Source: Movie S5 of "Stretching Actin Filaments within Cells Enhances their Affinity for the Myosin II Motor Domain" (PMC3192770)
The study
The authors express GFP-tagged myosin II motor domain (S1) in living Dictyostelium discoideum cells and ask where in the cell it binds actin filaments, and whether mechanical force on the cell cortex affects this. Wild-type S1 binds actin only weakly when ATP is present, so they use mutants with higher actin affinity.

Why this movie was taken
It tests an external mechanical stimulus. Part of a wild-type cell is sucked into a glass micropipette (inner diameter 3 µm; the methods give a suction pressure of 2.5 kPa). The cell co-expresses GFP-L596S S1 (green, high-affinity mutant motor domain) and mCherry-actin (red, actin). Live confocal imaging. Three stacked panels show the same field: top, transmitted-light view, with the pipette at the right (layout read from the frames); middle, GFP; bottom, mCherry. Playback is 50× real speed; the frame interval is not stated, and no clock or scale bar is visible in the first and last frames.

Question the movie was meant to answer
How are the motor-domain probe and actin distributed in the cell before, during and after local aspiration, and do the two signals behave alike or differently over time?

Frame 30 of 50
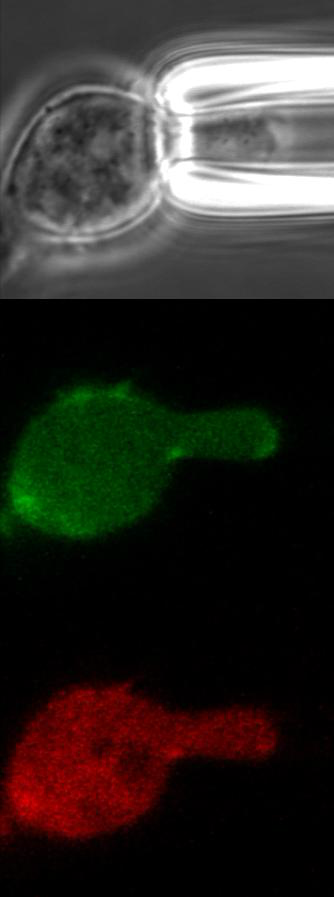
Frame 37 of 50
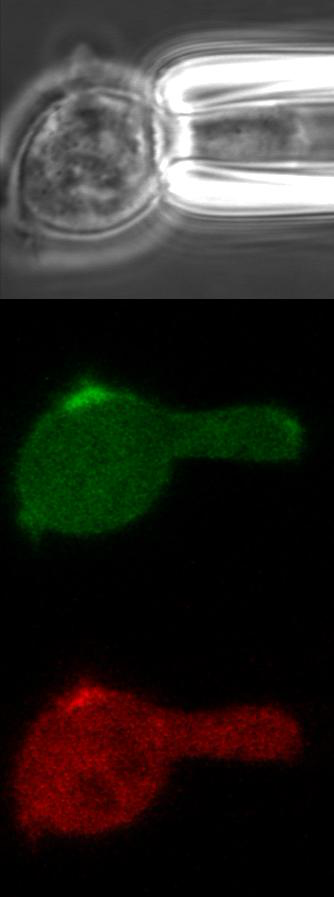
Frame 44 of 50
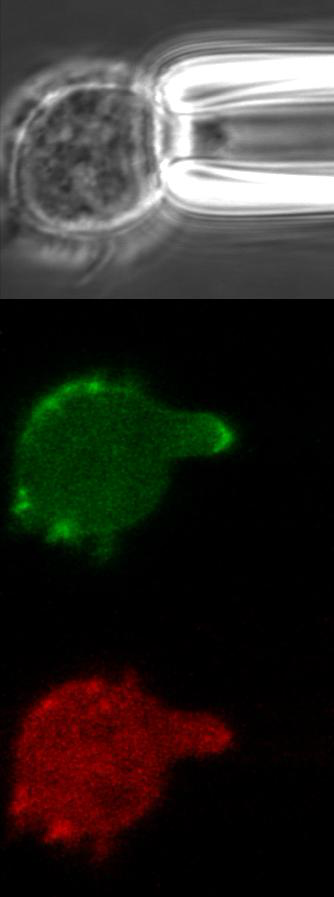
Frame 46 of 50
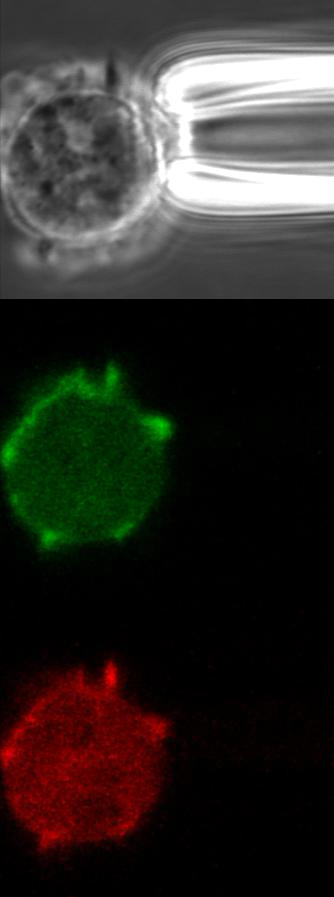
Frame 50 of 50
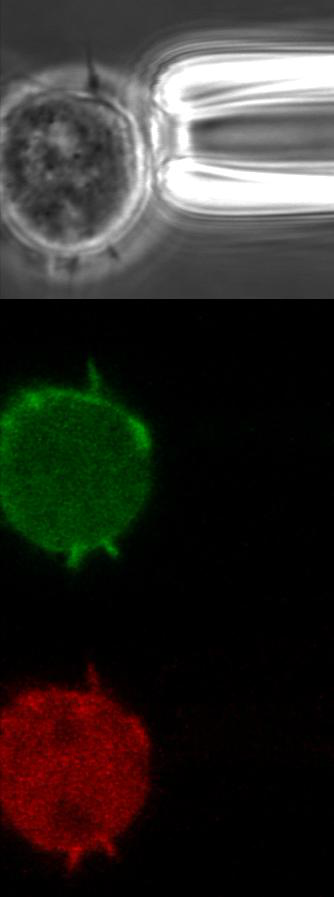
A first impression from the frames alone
The S1 motor head caps the tip most strongly while the lobe withdraws, and actin rises much less. Seen: during lengthening, S1 makes only a weak, intermittent tip crescent. After the lobe stops at about frame 38, S1 jumps at frame 40, forms a strong cap and condenses to a knob at frame 45. Actin shows only a faint cap and a modest rise. Established: this head has no tail, so it cannot accumulate by building bipolar filaments. Inference: filaments under contractile or resisting load may become better binding partners, so the relevant cue would not be stretch itself. Alternatives are compaction of the shrinking cortex, a delayed response to earlier stretch, or a thin actin layer hidden by soluble mCherry-actin.

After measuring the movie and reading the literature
Myosin head caps the withdrawing cell lobe
In the one filmed amoeba, a tailless myosin head collects most strongly at the tip of a pipette-sucked lobe as the lobe pulls back, with actin rising there less visibly at the same time, a time course the authors already plotted and later work showed for whole myosin II, actin and talin A.

First, what could not be tested. There is one aspirated S1 cell and one withdrawal. No pressure record, membrane marker or filament-specific probe exists, so cause and mechanism are open.

What is seen is clear. The lobe is longest at frame 37 and then withdraws within about ten frames. The tailless myosin head, weak at the tip for most of the lengthening, forms a crescent from frame 40 and a knob at frame 45. Its signal above cytoplasm goes from 24 +/- 8 to a peak of 142, unsaturated in the frames checked. Actin rises at the tip as well, with less contrast against its bright soluble pool, and peaks in the same frame. S1 had also made a briefer crescent at frames 20-24, while the lobe still lengthened.

Up to frame 42, S1 is added to the tip: the raw sum in the last 20 pixels grows 46% at nearly constant area and width. After that the sum stops growing while the area shrinks, so the knob is largely compaction. The one myosin I control cell shows no cap during withdrawal, though its images are poorer and would miss a weak one. I favour a contractile actin cortex forming at the tip as the lobe turns, labelled by a probe that prefers such cortex; this remains an inference.

The further idea, that withdrawal load rather than stretch improves binding, gains no support. S1 per actin is 3.35 and 1.97 in two lengthening periods and 2.48 in withdrawal. By another measure the lengthening value is unbounded, and a regression suggests more S1 per actin early, not late. That last result fits the authors' view that the early S1 rise does not need more actin. Late detection of actin is by itself weak evidence for a lead, since a proportional signal with this noise would also be detected late. Nor is the tip unique: it exceeds other bright edge spots during withdrawal, but edge spots at other times match or exceed it.

The authors already plot the result: Fig 3B shows GFP reaching 4.1 and mCherry 1.65 at 126 s, and Fig 3A marks actin only as the lobe shortens. Their text does not link the large late rise to withdrawal. PMC6449030 later made that link in the same assay for myosin II, actin and talin A, with lobe length plotted, and noted that the mutant motor domain behaves similarly. The finding is real but essentially reported; the remainder is a one-cell description.

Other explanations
1. First reader's idea: withdrawal load makes filaments better S1 partners and stretch is not the cue (about 8%). The needed test, S1 per actin before against after the turn, was run and gives no support. Ratios of sums: 3.35 (f15-25), 1.97 (f26-38), 2.48 (f39-50). Paired pixels: lengthening 11.5 (95% interval -87 to 98), withdrawal 2.98 (2.64-3.38). Regression leaves early actin below prediction, meaning more, not less, S1 per actin in lengthening. Only the body-cytoplasm reference points the other way, and it makes early actin excess negative, so it is not usable. Contractile load and stretch are also not separable.

2. Compaction. Not the sole cause before f42. After f42 the raw S1 sum stops rising (66,354 at f42; 54,791 at f44; 58,542 at f45) while area falls 792 to 517 px and mean brightness climbs 73 to 99. The late knob is thus largely explained by shrinking area. My earlier positive-only integral rose after f42 and the one in a check was flat; the reference-free sum favours compaction there. About 15% as the main cause of the whole cap.

3. Delayed response to earlier stretch (authors' stretch model), about 14%. Fits the f20-24 crescent and the low early actin; not separable by timing.

4. Optical or bulk-protein artefact, about 3%. S6 lacks the cap, but that control is limited: one cell, another probe, poorer images, a non-zero reading of 0.22 during lengthening; a synthetic cap of 0.5 cytoplasm read only 0.16 and one of 1.0 read 0.43. The S1 cap is about 1.2 (f42) to 2.8 (f45).

Tip not unique: in f39-50 S1 per actin is 2.48 at the tip against 1.22 at 19 other bright edge spots (nominal p=0.003, frames dependent). But spots at other times match or exceed it (f26-38: 3.01, n=6; f1-3: 19.7, n=6).

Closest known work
Nearest: PMC6449030 (opened; text and legend, figure image not seen). Same assay and pipette size. Fig 7 plots tip intensity with lobe length and shades retraction; GFP-myosin II, mCherry-actin, talin A and the talin A and B actin-binding regions increase during retraction (one cell each, two more each in S4). Signals fall during elongation, attributed to membrane-cortex separation. It says the mutant myosin motor domain behaves like the talin A region in aspiration. Left as new: only S1 itself set against lobe length, with actin in the same cell, n=1.

PMC3192770 (opened): same cell and curves; withdrawal not singled out as the time of the largest rise.

PMC4632591 (opened): blebs stop, re-form an actin cortex and retract; general model, no S1, no pipette.

PMC5071871 (abstract only): mutually exclusive myosin/cofilin binding in vitro; background.

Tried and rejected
S1 against tip speed during lengthening: no relation at lag 0 (rho=0.04, p=0.85); one of five lags gave rho=0.43, p=0.02 uncorrected, not relied on. The a check edge-spot sample missed bright projections and was replaced by a check. Late actin onset as proof that S1 leads: simulated actin proportional to S1, with the observed red noise, is first detected at median f44 (5th percentile f42); observed f41, so late detection alone is expected. But mean early actin is still below proportional (same call), so a real S1 lead is not ruled out. My first claim that integrated S1 'doubles' before f42 at constant area was narrowed: the factor depends on the reference, and only the +46% raw sum is reference-free.

